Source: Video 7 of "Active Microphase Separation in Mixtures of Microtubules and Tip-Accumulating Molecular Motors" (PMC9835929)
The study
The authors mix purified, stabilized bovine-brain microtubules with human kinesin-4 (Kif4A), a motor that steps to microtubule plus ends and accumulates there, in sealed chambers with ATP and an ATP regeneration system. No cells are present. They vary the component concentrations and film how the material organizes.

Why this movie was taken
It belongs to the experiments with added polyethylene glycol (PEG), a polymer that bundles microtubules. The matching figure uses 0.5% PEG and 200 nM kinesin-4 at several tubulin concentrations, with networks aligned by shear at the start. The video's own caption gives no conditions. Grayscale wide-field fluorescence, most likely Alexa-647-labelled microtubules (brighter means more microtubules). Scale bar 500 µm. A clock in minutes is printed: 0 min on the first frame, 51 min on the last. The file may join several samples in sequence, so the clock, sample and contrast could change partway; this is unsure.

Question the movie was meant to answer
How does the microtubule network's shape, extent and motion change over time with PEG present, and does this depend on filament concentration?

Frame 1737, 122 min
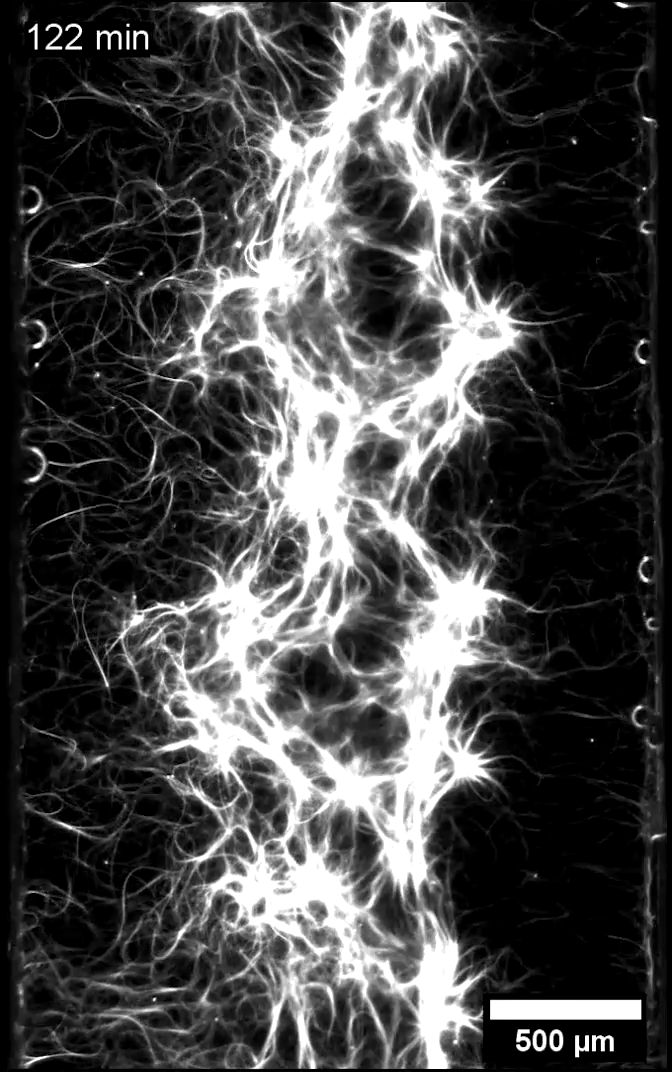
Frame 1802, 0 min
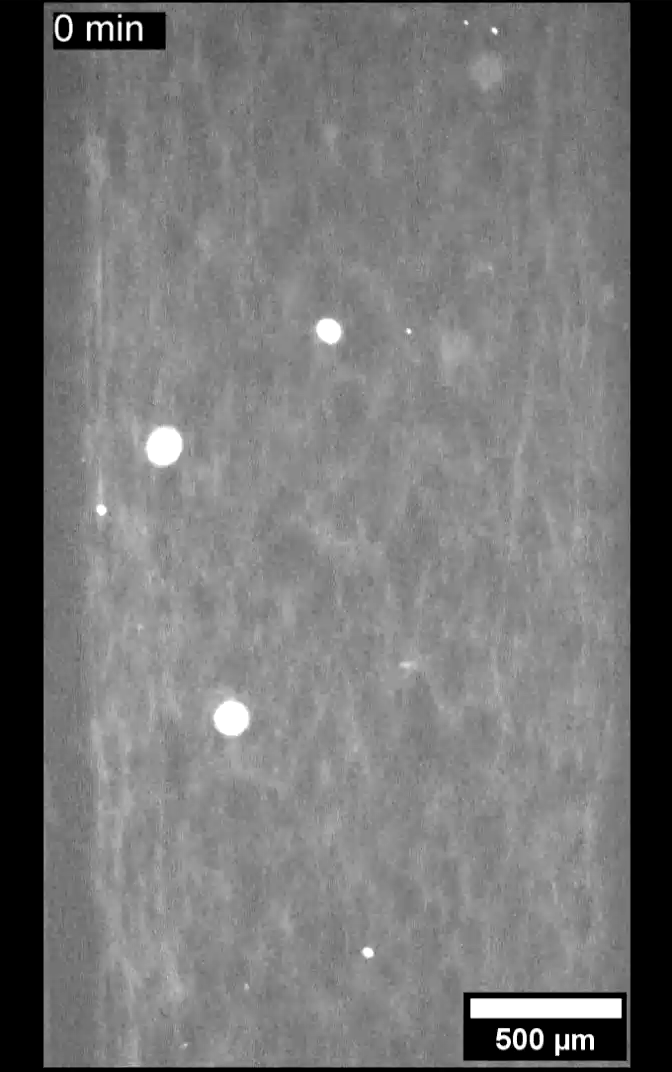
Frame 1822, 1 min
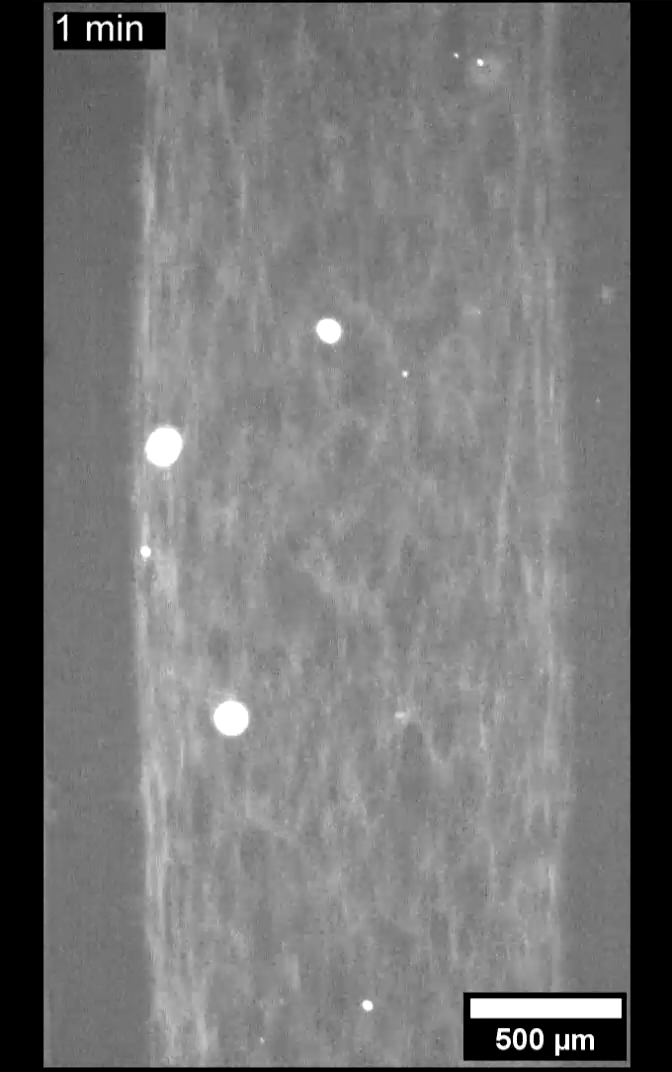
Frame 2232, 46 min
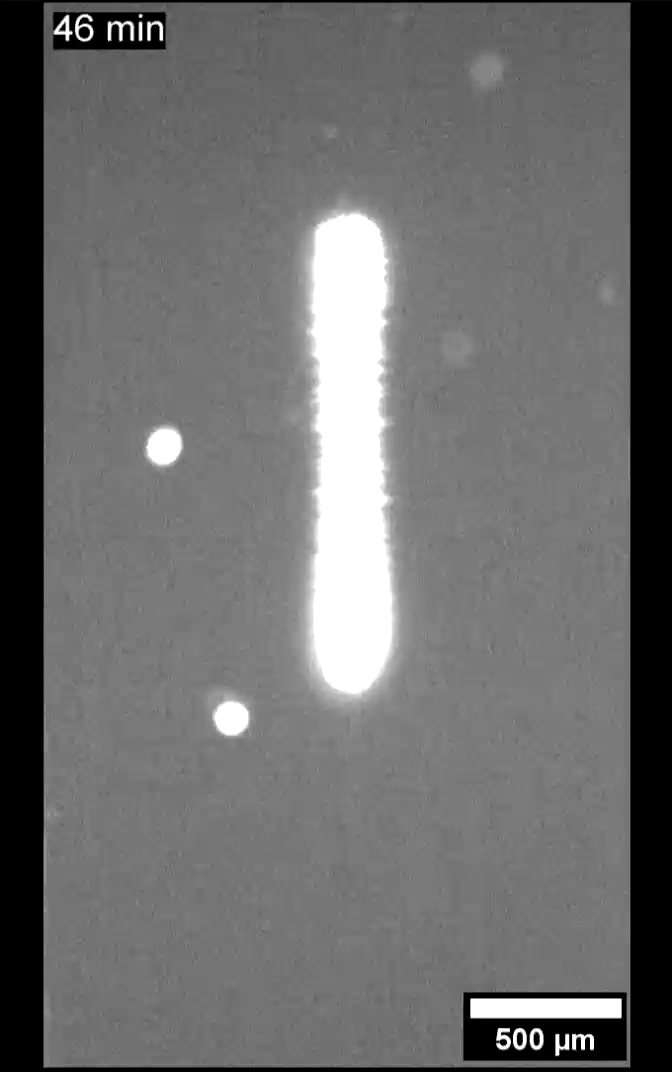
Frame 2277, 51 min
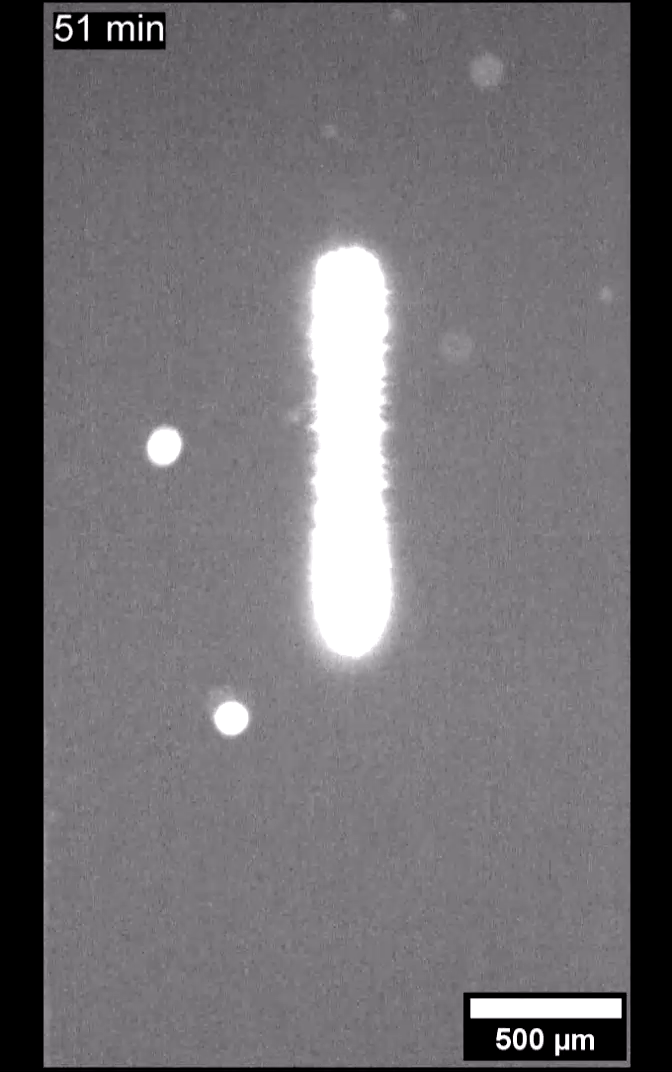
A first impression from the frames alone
Rod reaches a minimum width, then thickens and grows side tufts while shortening, as if filaments turn crosswise. Seen: the rod is narrowest (about 0.15 mm) near 17 min with fairly smooth edges, is bristled by 23 to 30 min, and is markedly thicker by 37 to 51 min as its ends approach. Simple bundling of lengthwise filaments should not shorten the rod or raise perpendicular tufts. Inference: plus ends may gather along a central plane or axis while filaments swing outward, turning an aligned bundle into a layered body with a brush surface. Compression folding of lengthwise bundles, producing surface loops, is an alternative.

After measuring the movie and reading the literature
Contracting filament rod keeps shortening; thickening mostly glare
After a motor-driven microtubule sheet narrows into a thin rod, the rod goes on shortening along its own axis, but most of its apparent thickening and part of its bristling could come from the image growing brighter, and the movie cannot show whether the filaments turn sideways.

Whether the filaments turn crosswise cannot be tested in this movie: the rod is 88-90% saturated, there is no motor channel, and the tufts are a few micrometres. What can be tested supports the shortening, and much less of the thickening and tufts.

A sparse microtubule network (4 µM tubulin) driven by kinesin-4 draws in from the walls into a rod. The rod then shortens along its axis: 829 to 411 px from 33 to 51 min, 0.039 per minute. Velocity is nearly linear along it, so the whole rod contracts. The same occurs in Video 2, so in 2 of 2 rods whose ends are in view.

Apparent width is least at 17-21 min, 153 µm, and reaches 257 µm at 51 min, at every threshold. Steady background and stuck beads rule out a gain change. But shortening packs about 3.5 times more fluorescence into each unit of length. Brightening the 17-min edge that much predicts 55-60 px where 64.7 px is measured and 41.4 px was the start. So 8-17% of real thickening is secured, not 56%. In Video 2 the same control leaves 19 px against 17.5.

The tufts shrink under the same control. At 51 min roughness exceeds expectation on the right edge only, 1 of 2; in Video 2 on 0 of 2. Faint bumps exist by 12 min. Axial compaction predicts much of the late roughness but too little at 28 min, and does not reproduce individual bumps; ridge linking failed over long times. Some growth is possible, not proven.

The reorientation idea rests on the paper's other samples. At 10 µM, confocal images show an aligned strip losing nematic order and gaining outward filaments on a motor sheet; at lower concentration the end state is a bilayer with filaments normal to the sheet. The phase diagram puts the 4 µM, 0.5% PEG sample in the same contracting-gel class. So a brush here is plausible, but inferred.

The authors' width curve for this sample shows only a slight rebound, and their text calls it a monotonic fall and plateau, consistent with a small true effect. I found no rod-length measurement in the text read. Network contraction along a line is known with other motors, and sequential-axis contraction with buckling in actomyosin.

The finding is mostly ordinary for this system: across first, then along. What is left as new is a measured axial strain in one rod. Raw unsaturated images, or confocal sections between 15 and 50 min, would decide thickening and orientation.

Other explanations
1. Glare and saturation make most of the thickening and visible tufts. For: brightness-matched controls; only a small rebound in Fig 8(b). Against: 8-17% width and one edge's roughness remain. About 0.7 for being more than half of the thickening.
2. Filaments throughout the rod turn crosswise into a layered body. For: Fig 4(c) shows interior order collapsing during roughening at 10 µM, and Fig 2(d-e) filaments normal to a motor sheet. Against: no direct support here; the interior is saturated and true thickening is small. About 0.3; compatible with the main account.
3. Compression folding, tufts being loops of lengthwise bundles. For: strong axial shortening. Against: no large bends of the rod. Loops and brush are not resolved at this magnification. About 0.15.
4. Gain or drift. Against: background and beads steady. Under 0.05.

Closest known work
Nearest: PMC9835929 (source, opened), which reports contraction, then roughening and outward filaments, and shows axial shortening in Video 2. Left as new: only the number for axial strain in the 4 µM PEG rod. PMC4764591 (passages read): extract network contracts in width, with dense edges and inferred Poisson ratio near 0; I saw no late axial phase in the passages. PMC6018151 (passages read): actomyosin sheet contracts vertically, then laterally, then buckles; actin, folds not bristles. PMC10014072 (passages read): quasi-one-dimensional microtubule networks contract along their length with rate set by motor speed; other motors. PMC5067607 and PMC11268426 were seen in search only, not opened.

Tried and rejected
Earlier reading that roughening is firmly real: narrowed, since the glare control leaves it on 1 of 2 edges in Video 7 and 0 of 2 in Video 2. Gain drift: rejected (first bead crops in a check missed the beads). Bump-for-bump persistence: kymograph suggests it, but linking and correlation do not support it. Volume from L x W squared: dropped, width inflated and depth unknown. Interior orientation: cannot be run, rod saturated.

